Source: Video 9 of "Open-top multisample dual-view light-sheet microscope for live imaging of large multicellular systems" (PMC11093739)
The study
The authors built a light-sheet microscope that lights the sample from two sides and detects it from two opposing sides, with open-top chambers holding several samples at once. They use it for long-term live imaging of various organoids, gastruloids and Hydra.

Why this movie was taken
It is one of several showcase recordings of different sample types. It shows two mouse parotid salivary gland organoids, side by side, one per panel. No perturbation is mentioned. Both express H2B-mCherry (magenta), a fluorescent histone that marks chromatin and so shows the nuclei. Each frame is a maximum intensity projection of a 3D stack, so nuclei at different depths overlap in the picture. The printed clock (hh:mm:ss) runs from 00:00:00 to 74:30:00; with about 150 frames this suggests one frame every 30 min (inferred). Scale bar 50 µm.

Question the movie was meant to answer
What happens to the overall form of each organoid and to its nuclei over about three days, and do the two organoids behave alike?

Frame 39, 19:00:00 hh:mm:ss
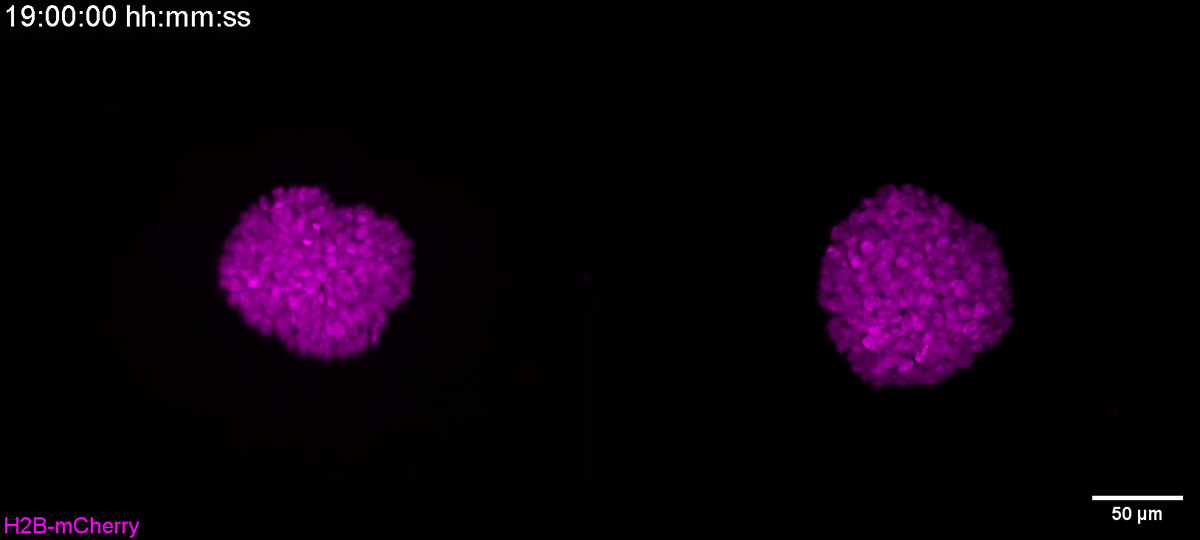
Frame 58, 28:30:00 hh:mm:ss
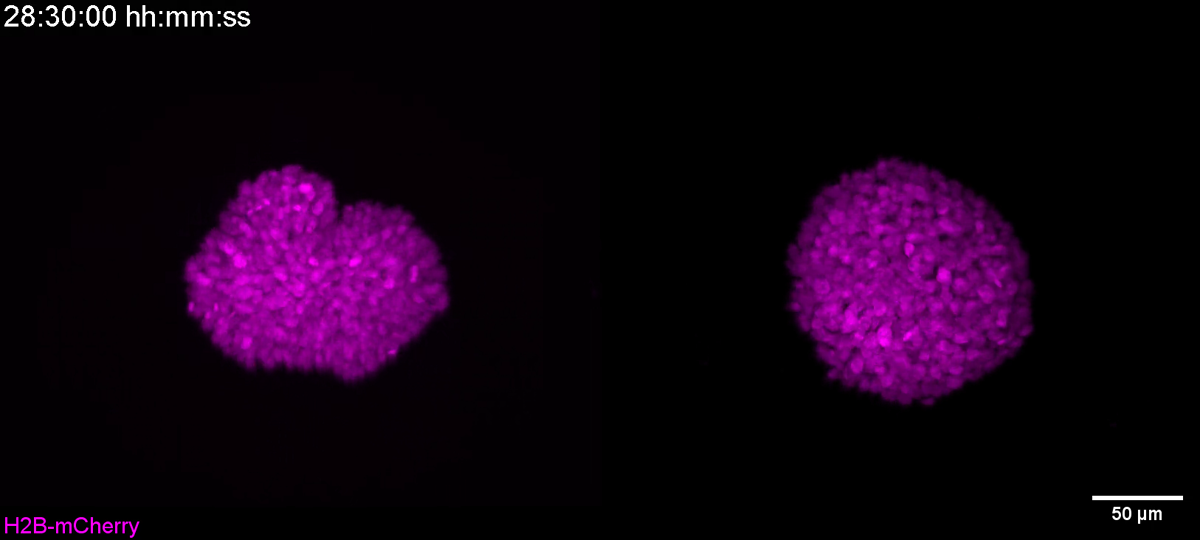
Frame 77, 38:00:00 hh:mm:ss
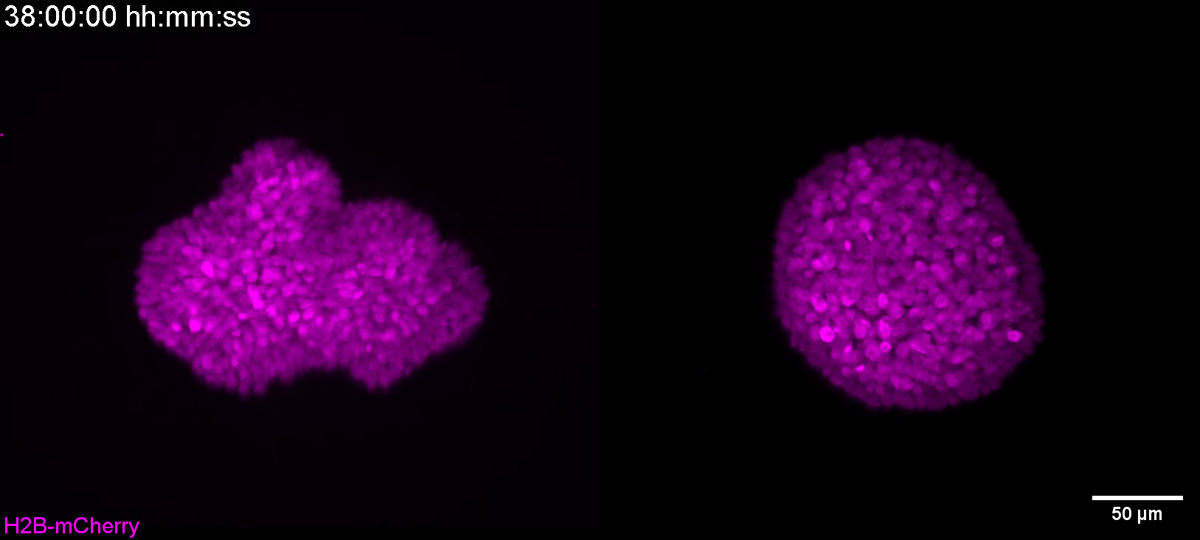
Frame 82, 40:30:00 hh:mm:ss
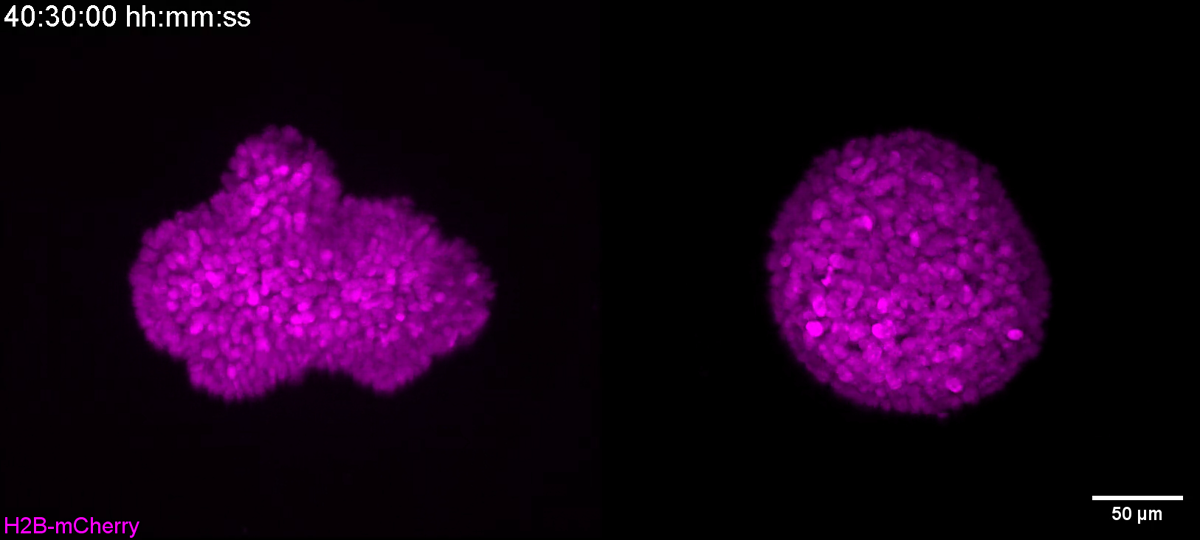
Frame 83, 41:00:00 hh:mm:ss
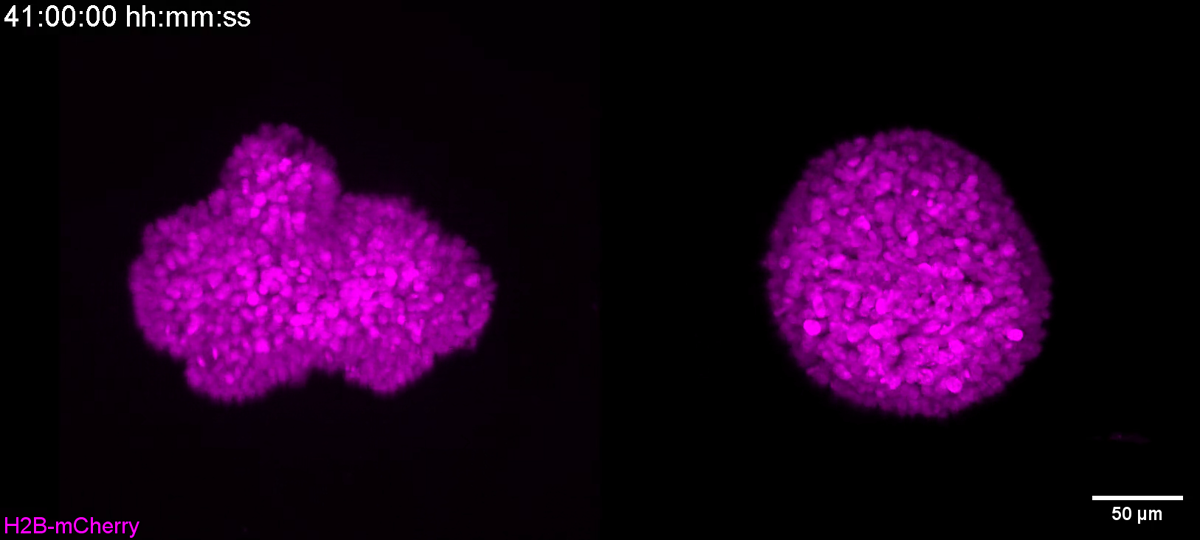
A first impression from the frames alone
Two similar clusters take opposite forms: one branches and one remains a smooth rounded body. Both begin as compact clusters and grow while rounded. The left becomes angular around 10:30-11:00, holds a cleft by 19:00 and then branches repeatedly. The right never forms a lasting cleft. Early size does not explain this, because the smaller cluster branches. Both forms are known in salivary cultures, but here the choice can be dated. Founder-cell identity, luminal pressure, cortical tension or local gel properties could bias it (inference). One organoid of each form cannot separate these.

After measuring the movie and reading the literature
One salivary organoid branches, its neighbour stays round
Of two mouse salivary gland organoids, 1 of 2 becomes uneven from about 10 hours, keeps a deepening cleft by 20 hours and turns many-lobed, while the other passes the size at which the first one folded yet stays smooth to the end of the three-day recording; why they differ was not tested.

What could not be tested comes first. The movie holds two organoids, one of each form, as projections of nuclei only. No fate marker, lumen, gel property or frequency can be read from it. The cause of the split is therefore open.

What is seen is clear. Up to 10 h the two outlines show no consistent difference: the left has the deeper concavity in 7 of 20 frames and the larger hull defect in 12 of 20. At 10-15 h the left has the larger hull defect in 10 of 10 frames, at three thresholds, which supports the first reader's date for an uneven outline. Its concavity is deeper in only 7 of 10, however, and its roughness falls again by 18 h. The indentation stays above 4 um from 15.5-16 h, and from 20 h the left is deeper in 110 of 110 frames. The cleft by 19 h is therefore about right, with 16-20 h as the range. At the end the left has eight pockets deeper than 5 um and the right none. The right has brief concavities above 5 um in 7 of 150 frames, none lasting. These dates describe visible shape, not a cell decision.

On size, the right reached at 10-17 h the areas the left had at 15.5-20 h and ended 3.4 times larger than the upper one without a cleft. A plain size threshold fails for this pair; one pair cannot exclude size as a bias. A delay beyond 74.5 h also remains possible, although the right becomes smoother and its late area doubling time is about 107 h against 43 h.

Founder make-up is the leading inference, not a result. The organoids were imaged a week after hard splitting in FGF2/NRG1 medium. The nearest paper opened, PMC9174290, reports tree-like mouse parotid organoids, and solid or cystic human ones by cell of origin. Against a simple cystic reading, no hollow was shown in the right organoid, and nuclear peaks became sparser in both. Gel effects stay open.

No other movie shows salivary organoids, so repetition is untested. In three movies used to check the measure, it read 9 of 9 late intestinal organoids as indented and a smooth liver body as convex.

The paper shows only the branching organoid (Extended Data Fig. 6b) and does not discuss the split in the passages read. The Reporting Summary could not be read. The forms are known; what is left is one dated, side-by-side example.

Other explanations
1. Local gel or chamber conditions (stiffness, distance from gel surface, neighbours, medium access): about 25%. Seen: nothing that measures them. Not excluded.
2. R is delayed beyond 74.5 h or stops growing early: about 12%. For: late area doubling 107 h against 43 h. Against: it passed the size at which L folded and its hull defect falls to 0.008. Slower growth may be a result of staying round. The recording cannot exclude later branching.
3. Clefts in R face the detectors and are hidden by projection: about 5%. Against: L shows 8 pockets around its rim, R none; all lobes of R would have to lie along the optical axis. Not testable without the stack.
4. L was two touching clusters: about 2%. Against: it looks like one rounded body to about 9 h and later forms many pockets.
5. Display artefact: about 1%. Same result at 0.2x, 0.3x and 0.4x and across the gain step.

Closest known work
Nearest: PMC9174290 (opened by passages). Same: mouse salivary organoids in NRG1/FGF medium branch and bud, parotid ones with small tree-like ducts, sublingual ones with large cystic lumens; human organoids are solid or cystic, by basal or luminal origin. Left as new: a dated side-by-side time-lapse of one branching and one round mouse parotid organoid, n = 1 each.
PMC7818507 (opened by passages): mouse parotid organoids with lobular structures; cites a division of salivary cultures into 'spheres' and branched or lobular 'organoids'. End-point images.
PMC6662831 (opened by passages): mouse submandibular ductal line makes spheroids with lumens; FGF2 reshapes pro-acinar spheroids. Cell lines.
PMC8988230 (opened by passages): mammary organoids bud with FGF2 and stay spherical in basal medium or with EGF. Form set by medium, other gland.
PMC8421180 (opened by passages): review, nothing on the split in what was read.
PMC4582177 (abstract only): human breast luminal progenitors form spheres, basal cells branch.

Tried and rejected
My own earlier wording that the outlines are alike to 15 h: rejected, since L has the larger hull defect in 10 of 10 frames at 10-15 h. Threshold 0.5x median: false pockets in R. Lumen test by nuclear spacing and brightness by depth: both organoids change the same way, no verdict. Early rotation by patch matching: before 10 h match scores 0.57-0.67 sit close to frames 7.5 h apart (0.52-0.58), so 30-min sampling cannot test it; apparent motion falls in both by 30 h. Volume and cell counts not attempted from projections.

